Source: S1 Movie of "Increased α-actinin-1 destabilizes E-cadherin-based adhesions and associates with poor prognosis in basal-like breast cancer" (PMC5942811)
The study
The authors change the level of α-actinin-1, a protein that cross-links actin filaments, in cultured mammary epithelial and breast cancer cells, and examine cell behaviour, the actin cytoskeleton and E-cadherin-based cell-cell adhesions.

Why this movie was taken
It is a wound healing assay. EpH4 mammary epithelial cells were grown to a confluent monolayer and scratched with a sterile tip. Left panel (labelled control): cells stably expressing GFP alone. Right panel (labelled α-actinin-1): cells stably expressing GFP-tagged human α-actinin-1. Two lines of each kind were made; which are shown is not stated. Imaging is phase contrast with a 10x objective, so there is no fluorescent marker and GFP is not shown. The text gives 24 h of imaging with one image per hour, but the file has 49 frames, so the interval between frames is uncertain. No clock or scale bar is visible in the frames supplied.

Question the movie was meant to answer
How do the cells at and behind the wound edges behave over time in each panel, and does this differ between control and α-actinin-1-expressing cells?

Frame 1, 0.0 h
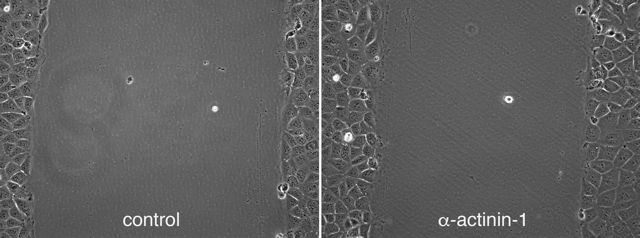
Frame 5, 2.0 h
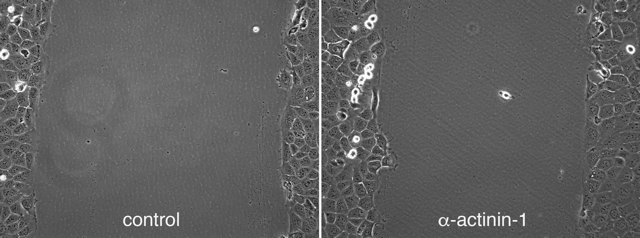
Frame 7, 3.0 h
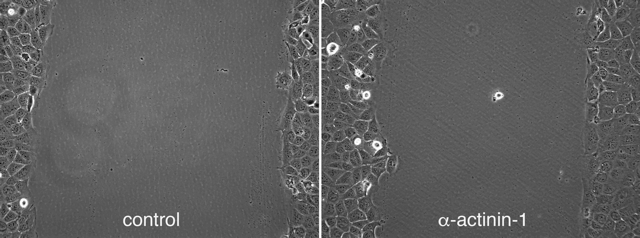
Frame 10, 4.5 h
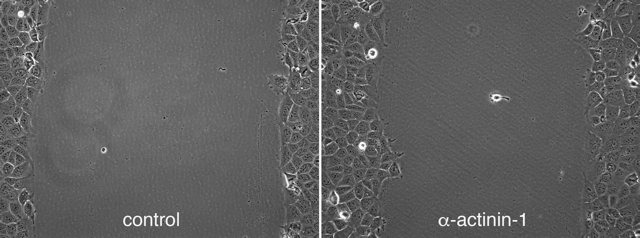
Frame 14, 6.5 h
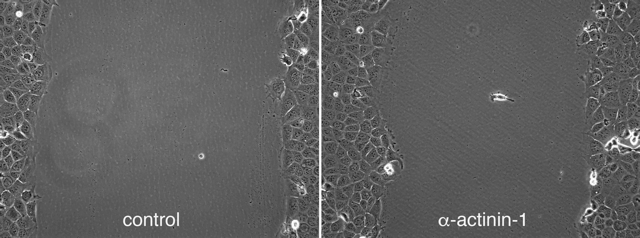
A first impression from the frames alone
Burst of probable mitoses within about 2 h of wounding, too soon for re-entry from G1. Seen: several cells in one row along the edge become bright and round, some of them paired, by 1.5-2 h. By 2.5 h small flat cells in a continuous layer replace them. Known: quiescent or G1 cells need many hours to reach mitosis, and in other epithelia stretch can release G2-paused cells into mitosis within about an hour through Piezo1. Inference: loss of contact on one side may have stretched the cells behind the edge and released a G2 pool. Chance synchrony of a clone or reversible contraction could look the same. The timing stays too short for G1 re-entry even if frames were hourly.

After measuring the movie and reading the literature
Early cluster of cell divisions beside a scratch
A patch of neighbouring cells beside one of four wound margins divided almost together about 1.5-2 hours into the film, but a cluster of similar size appears in the same margin about nine hours later and divisions were already under way elsewhere, so the film cannot show whether wounding set it off.

What cannot be tested comes first: the film has no cell-cycle marker, no frames before the scratch and no unwounded field. The cause of the burst is therefore untested.

What is seen is sound. In one of four wound margins, the left bank of the alpha-actinin-1 panel, flat cells at 1.0 h round up at 1.5 h, several are touching pairs at 2.0 h, and by 2.5 h small flat cells in a continuous sheet replace them. I count about six to eight such divisions among 91-95 cells. The paper's 24 h image of this field matches the last frame closely, so half-hour frames are well supported.

The early rate is raised, though not securely. This margin has 9 candidate divisions in frames 4-6 against 3.4 expected; the other three have 11 against 7.0. Shifting each record in time, which keeps its clumpiness, gives p=0.047 for this margin, 0.137 for the other three and 0.020 for all four. Allowing for choosing the best of four margins gives 0.148. The window itself was chosen because of the finding, so these values are generous.

The timing argument for a released G2 pool does not hold by itself. Other margins, control included, already contain dividing cells in the first three frames, and the whole culture grows several-fold (Fig 2C). In such a population some cells are always close to mitosis. A cluster of similar size returns in the same margin at 11 h (8 bright round bodies against 7 early; seen). Early divisions are no nearer the edge than the tissue is, though the view is too shallow for a firm test.

Local synchrony that fell early by chance is slightly the better reading. It has weak points: once early frames are removed, clustering in this margin is not significant at short range, and the control panel shows none. Kinship is inferred from cousin correlations in other cells, and my attempt to follow the daughters into the later cluster failed.

A wound-released G2 pool stays open at about one in three. Dense MDCK sheets show just such a burst 1-2 h after release, through E-cadherin tension and Wee1, and all four margins here lie above expectation. Recovery from handling would look the same. No alpha-actinin-1 effect is seen.

The paper passages and the figures opened do not report the burst. At best it carries a published response to mammary cells. Imaging FUCCI cells before and after many scratches, beside unwounded fields, would decide.

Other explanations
1. G2 pool released by wounding, through E-cadherin tension or Piezo1 (about 33%). For: 4 of 4 banks lie above expectation in frames 4-6, pooled p=0.020; timing equals the published 1-2 h burst in dense MDCK. Against: window chosen after the fact; other three banks alone p=0.137; no edge enrichment (weak test); a cluster as large comes at frame 23 without a new wound; cells near the early cluster look little stretched (by eye); low-density MDCK did not respond and density here has no scale. Untested: G2 state, tension, Piezo1.
2. Delay then release after handling, such as cooling or medium change (about 14%). For: this bank has 0 candidates in frames 1-3 (3.8 expected by area), then 9 in frames 4-6. Against: control right bank has 5 vs 2.5 in frames 1-3. Cannot be separated from rival 1 without an unwounded control.
3. Reversible contraction, detachment or death (under 3%). Against: round cell, touching pair, small flat cells in successive frames.
4. Entry from G1 after wounding: too slow (established knowledge), but not needed, since cells were already cycling.
5. Alpha-actinin-1 effect on the early burst: not supported; the opposite bank of the same panel (3 vs 1.9) behaves like the control banks.

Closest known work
Nearest: PMC7617330 (opened, passages): dense, cycling MDCK sheets show a burst of mitoses within 1-2 h of stencil removal, over within 4 h, from cells already in G2, through E-cadherin tension and Wee1 loss. Same: epithelial sheet, new free edge, timing. Differs: EpH4, tip scratch, one patch in one of four margins, later clusters, no reporter. Left as new: at most the cell type. PMC7018508 (opened, passages): cousin and second-cousin cycle lengths correlate in neuroblastoma and ES cells; no wounds or sheets studied. Piezo1 stretch-division paper (Gudipaty 2017): attempted as PMC5334365, not in the open collection, not read. PMC12571905 (abstract only): says stretch promotes division through Piezo1. PMC11419669 (abstract only): automated space-time analysis of divisions during repair.

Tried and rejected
Second-generation test by optical flow: flow kept two debris marks within about 5 px of eye-read positions to frame 20, but early sites only partly overlap the 11-12 h cluster; not established. Edge-distance test: no enrichment, field too shallow. Poisson test (P=0.019) replaced by circular shifts because counts are clumped (variance/mean 1.9 in this bank, 2.4 pooled). Claim that much larger clusters recur later: narrowed, because a check merges touching cells; unmerged counts are 7 early and 8 later. Claim of more clustering with alpha-actinin-1: dropped as one field per line and uncorrected tests. Implied cycle times of 26-47 h are likely too long, since dim divisions are missed.

